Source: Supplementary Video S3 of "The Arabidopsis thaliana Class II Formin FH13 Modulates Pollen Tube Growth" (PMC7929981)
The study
The authors examine what FH13, a Class II formin (a family of actin-nucleating proteins), does in Arabidopsis thaliana pollen and pollen tubes, using insertion mutants and plants carrying fluorescently tagged FH13.

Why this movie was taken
It is part of the description of where tagged FH13 is found in living pollen tubes. One pollen tube, grown in vitro on germination medium, carries FH13-YFP driven by the ubiquitin 10 promoter (an overexpression line) in the silencing-deficient rdr6-12 background. Green is FH13-YFP fluorescence, overlaid on the grey bright-field image. The paper says such localization imaging used a spinning disc confocal microscope with a 100× objective. Single panel, 15 frames; the printed clock runs from 0 to 130 sec. Scale bar 10 µm.

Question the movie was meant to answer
How is the FH13-YFP signal distributed within a living pollen tube, and does that distribution change over time?

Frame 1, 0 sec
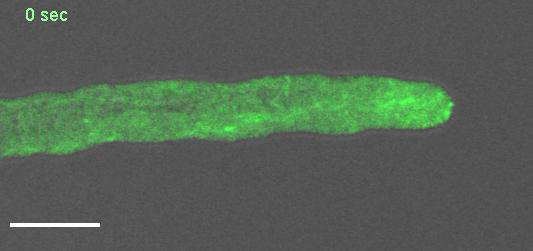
A pollen tube is a single cell that elongates only at its dome-shaped apex, where secretory vesicles fuse to add membrane and soft, pectin-rich wall while turgor pushes the dome forward. In pollen tubes generally, long actin cables along the shank carry organelles and vesicles toward the tip, and a finer, fast-turning actin array near the apex sorts vesicles for secretion or recycling. Formins nucleate and elongate these filaments. Class I formins usually span the membrane. Class II formins such as FH13 carry a PTEN-like domain instead; in tobacco leaf cells FH13-YFP lay along microtubules and beside the endoplasmic reticulum (PMC6982070). The movie asks where FH13-YFP sits in a growing tube and whether that place is stable.

At the start, FH13-YFP fills the cytoplasm. It is about one and a half times as bright in the last 10 µm or so as in the shank, and in the shank it favours one flank, as a band roughly 20–30 µm behind the tip. Elongated patches could be organelles, vesicle streams or cytoskeleton-associated protein. Small bright foci line the very apex, probably at or just beneath the plasma membrane where exocytosis is expected. The tapered, intact dome fits a tube able to grow, but one frame cannot show growth. Because FH13-YFP is overexpressed, the diffuse pool may exceed the native one, and signal alone does not report nucleating activity.

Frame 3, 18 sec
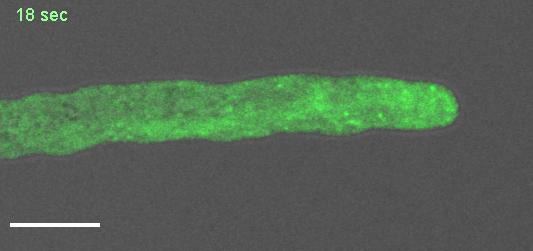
The tube is growing, slowly: its dome advances by roughly 0.35 µm in the first 9 s and only about half as far in the next, near 1.7 µm/min overall, while the shank outline behind stays in place, as expected when new wall is added only at the tip. The dome also looks slightly blunter from 9 s on, perhaps because the yielding zone of wall has shifted or the focus has changed.

FH13-YFP stays throughout the cytoplasm and richer toward the apex, and the bright band along one flank of the shank persists, but the fine patches elsewhere rearrange completely between successive frames. Streaming probably carries the membranes or organelles it associates with, although 9 s sampling is too slow to follow any one patch. By 18 s, discrete puncta stand out near the tip's flank and some 9–13 µm behind the apex. These could be vesicles or small organelles bearing FH13, or overexpression aggregates. The foci at the very apex have become less distinct, leaving a smoother rim, so they look transient rather than fixed, as exocytic or endocytic sites would be, though small focus shifts could contribute.

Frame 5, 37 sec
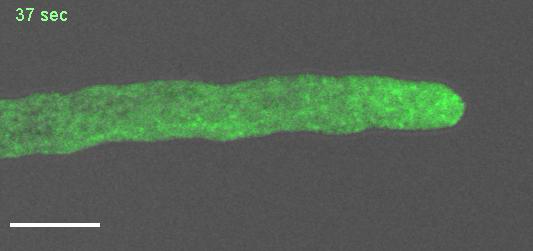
The tube keeps growing, but less evenly than before: its dome barely moves by 28 s, then advances about 0.65 µm by 37 s and becomes more tapered. The average stays near 2 µm/min. In pollen tubes generally, secretion and wall yielding can fluctuate over seconds, which could explain such a step, though a small focus change could mimic part of it.

FH13-YFP briefly marks a thin, nearly straight strand at 28 s. It runs obliquely across the tube for some 12–15 µm, ends in bright patches several micrometres behind the apex, and at its rear joins the bright flank band of the shank. The strand is gone by 37 s, whereas the flank band remains, though weaker and less continuous. FH13 probably decorated a cytoskeletal bundle, either an actin cable or microtubules, or membranes drawn out along one. Without a marker for each these cannot be separated, and the strand may have left the focal plane rather than disassembled.

Foci on the apical rim reappear at 28 s and then blur into a bright apical cytoplasm, supporting short-lived or in-and-out-of-focus cortical sites. The apical enrichment itself persists.

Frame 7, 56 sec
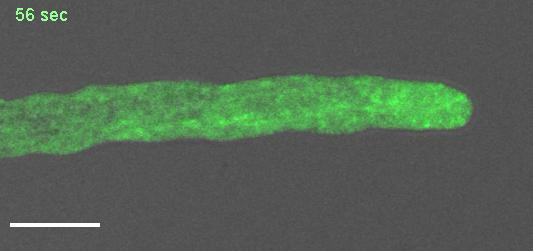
The tube keeps growing at about 2.6 µm/min, again unevenly at its pole. Its apex advances about 0.6 µm by 46 s, when the dome is distinctly pointed, and about 0.2 µm more by 56 s as the dome rounds off again. The dome as a whole enlarges more evenly than its pole, so part of this is reshaping: a narrow point may yield first and the surrounding wall then catch up, though a bright FH13-YFP focus at the pole at 46 s exaggerates the point.

FH13-YFP again resolves into lengthwise streaks. Several faint, roughly parallel ones lie in the shank at 46 s, and by 56 s brighter ones run some 22–40 µm behind the apex, on the same flank that has been brighter since the start. Their return to one side fits a lasting cytoskeletal track there, of actin cables or microtubules, with the membranes moving along it, better than a chance strand. At 46 s, puncta also dot the shank's edge and a dim pocket appears about 9 µm behind the tip, perhaps a passing organelle that excludes FH13. By 56 s the pocket has filled and the puncta are less distinct. The apical enrichment persists while the finer pattern reorganises.

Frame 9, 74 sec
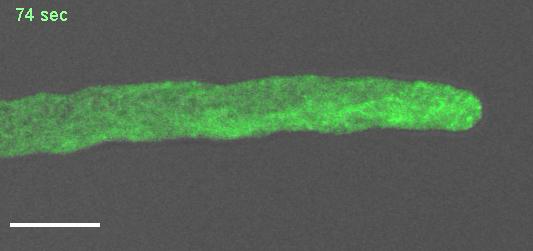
The tube is growing faster: its apex advances about 0.7 µm by 65 s and 0.45 µm more by 74 s, nearly 4 µm/min. Both intervals show clear growth, and the dome is narrow in both, about 3.4 µm across just 1 µm behind the pole compared with 3.8 µm at 56 s. Wall yielding is probably concentrated near the pole during this faster stretch, although fluorescence outlines only the cytoplasm and not the wall itself.

FH13-YFP gathers into short streaks about 8–11 µm behind the apex at 65 s. By 74 s the bright flank of the shank extends forward into a broad band that slants inward, some 10–30 µm behind the tip, while the opposite side is dimmer; this is the strongest side-to-side difference so far. It probably reflects a cytoskeletal bundle and the membranes streaming along it; an uneven layout of excluded organelles could give the same asymmetry. A short, bright rod at the flank, about 12 µm back, is distinct only at 65 s.

Small foci line the apical rim in both new frames, so cortical sites recur while the tip advances, though individual foci cannot be tracked.

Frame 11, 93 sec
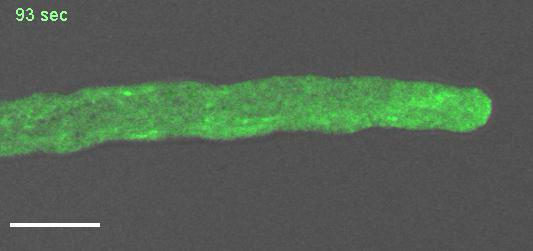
The tube keeps elongating at a little over 3 µm/min: its apex gains roughly 0.35 µm by 84 s and 0.7 µm more by 93 s. The narrow dome becomes broader and blunter again, with squarer shoulders, so wall is probably yielding over a wider part of the apex, although a focus shift could contribute.

FH13-YFP loses the slanting front of the band by 84 s and gathers instead into a patch about 5–10 µm behind the tip. The flank it ran along stays brighter than the opposite side, more weakly than at 74 s, and by 93 s thin, bright streaks reappear within it some 25–40 µm back, while the patch behind the tip spreads into lengthwise streaks. The slanting arm was therefore a passing arrangement, but it branched from a lane that lasts, as expected if a stable bundle along that flank guides changing streams of membrane. The protein also gives the very apex a slightly brighter edge, about a tenth above the cytoplasm just inside it and rather even at 93 s. The edge may be FH13 at the plasma membrane or on vesicles crowded just beneath it; this resolution cannot separate the two.

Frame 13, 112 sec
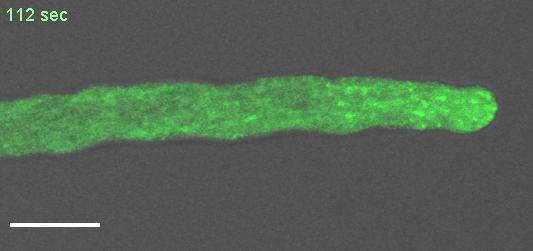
The tube keeps elongating but slows to about 2 µm/min: its apex gains roughly 0.2 µm by 102 s and 0.45 µm by 112 s. The dome is at its bluntest at 102 s and narrows to a more pointed apex by 112 s, so wall yielding may have become concentrated near the pole again, although a bright focus at the pole adds to the point.

FH13-YFP shifts from streaks to discrete bodies. The streaks behind the tip fade into diffuse patches by 102 s, with only short streaks left along the brighter flank of the shank. By 112 s many bright puncta and short rods occupy the last 15–18 µm, with a lone rod about 27 µm back, and the shank's two flanks are nearly equal for the first time. The bodies are probably vesicles or small organelles carrying FH13 and delivered by streaming, though overexpression aggregates, which FH13-YFP formed in strongly expressing tobacco cells (PMC6982070), remain possible. A change of focal plane could reveal them too, since their abundance may not mean new assembly.

The apical rim is at its smoothest at 102 s and then shows separate foci at 112 s, some just inside the dome. It changed within one frame, which fits short-lived cortical sites or docked vesicles, or a different optical plane, while overall apical enrichment persists.

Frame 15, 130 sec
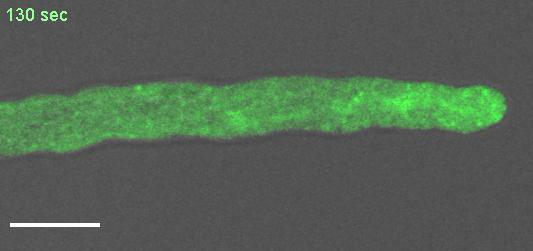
The tube speeds up again, to a little over 3 µm/min: its apex gains roughly 0.65 µm by 121 s, then about 0.3 µm by 130 s as the pointed dome rounds off. Across the movie it adds nearly 6 µm, so growth continues despite FH13-YFP overexpression.

The many FH13-YFP bodies near the tip prove short-lived. By 121 s most of the brightest have gone, leaving dimmer puncta and one bright round body at the flank about 10 µm back; by 130 s that body is gone too and hardly any distinct ones remain behind the dome. Diffuse patches then lie about 11 and 30 µm behind the apex. Such turnover favours mobile vesicles or organelles over fixed aggregates, though some bodies may simply leave focus. Foci line the dome at 121 s and only a few remain distinct at 130 s.

FH13-YFP thus keeps a stable overall layout in this tube: cytoplasmic, enriched in the last 10 µm, and brighter along one flank of the shank, a bias that is present again at 121 s but weak at 130 s. Its finer pattern turns over within seconds, probably through streaming and membrane traffic. Which membranes, actin filaments or microtubules it binds would need a second marker.

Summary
A pollen tube elongates only at its apex, where vesicle fusion supplies membrane and soft wall and turgor drives expansion. In pollen tubes generally, actin cables bring vesicles forward, and formins build such filaments. Here the dome advances nearly 6 µm in 130 s (about 2.7 µm/min) while the shank outline stays put. Growth averages about 2 µm/min until 37 s, rises to nearly 4 µm/min between 56 and 74 s, dips to about 2 µm/min between 93 and 112 s and then recovers. The dome alternates between tapered (46, 65–74, 112 s) and blunt (28, 84–102 s).

FH13-YFP fills the cytoplasm and stays about 1.4–1.6 times brighter in the last 10 µm than in the shank. Along the shank one flank is brighter for most of the movie. Finer features come and go: an oblique strand at 28 s, a slanting band at 74 s, flank streaks at 93 s, many puncta at 112 s, diffuse patches at 130 s, and foci on the apical rim. Streaming and vesicle traffic probably cause this turnover, with focus changes contributing.

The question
The movie answers this partly. FH13-YFP is spread through the cytoplasm, enriched in the apical 10 µm and along one flank, with transient foci at the apex and transient streaks and puncta elsewhere. The overall layout is stable (compare 0, 37 and 130 s), while the fine pattern is renewed within one 9 s interval: a strand present at 28 s is gone by 37 s, the slanting band of 74 s loses its front by 84 s although the flank stays bright, and the bright bodies of 112 s have mostly gone by 121 s and almost entirely by 130 s. The movie cannot identify the structures carrying FH13, separate plasma membrane from vesicles beneath it, or track single bodies, and image compression limits the smallest foci. It shows one overexpressing tube, without a free-YFP control. The study's FH13-Venus tubes look smoother: the wild-type one shows no apical enrichment and the fh13-1 one at most a slight one, so the pattern here may belong to this line or tube.

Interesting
1. The apex seems to advance in pulses: large steps (0.6–0.7 µm per interval) end at 37–46, 65, 93 and 121 s, with smaller ones between, a spacing near 28 s. Published Arabidopsis tubes may grow steadily or oscillate, with a period near 49 s in one analysed series (PMC5853864). Confidence is low to moderate: there are only about four cycles at three frames each, and bright foci at the pole can distort a step. Imaging once a second for 10 min, with a wall or membrane dye, would test it and show whether dome shape follows the same cycle.

2. One flank of the shank, about 12–30 µm behind the starting tip, is brighter than the other for nearly the whole movie, and the 28, 74 and 93 s strands run along it or branch from it. FH13 may follow a lasting bundle. Actin cables last along the shank in the study's LifeAct movie, but in tobacco leaf FH13-YFP lay along microtubules (PMC6982070). A tilted tube or a large excluded organelle could also cause the bias. Confidence is good for the lane, low for its identity. Dual imaging with Lifeact and a microtubule marker, plus latrunculin B or oryzalin, would separate these.

3. FH13-YFP is enriched at the apex here, but little or not at all in the FH13-Venus tubes. High expression may fill apical membranes or sites that are too sparse to see otherwise, or tubes may simply differ. Confidence is good for the difference between these tubes, low for the cause. Imaging many tubes of each line beside free YFP, across a range of expression, would test it.

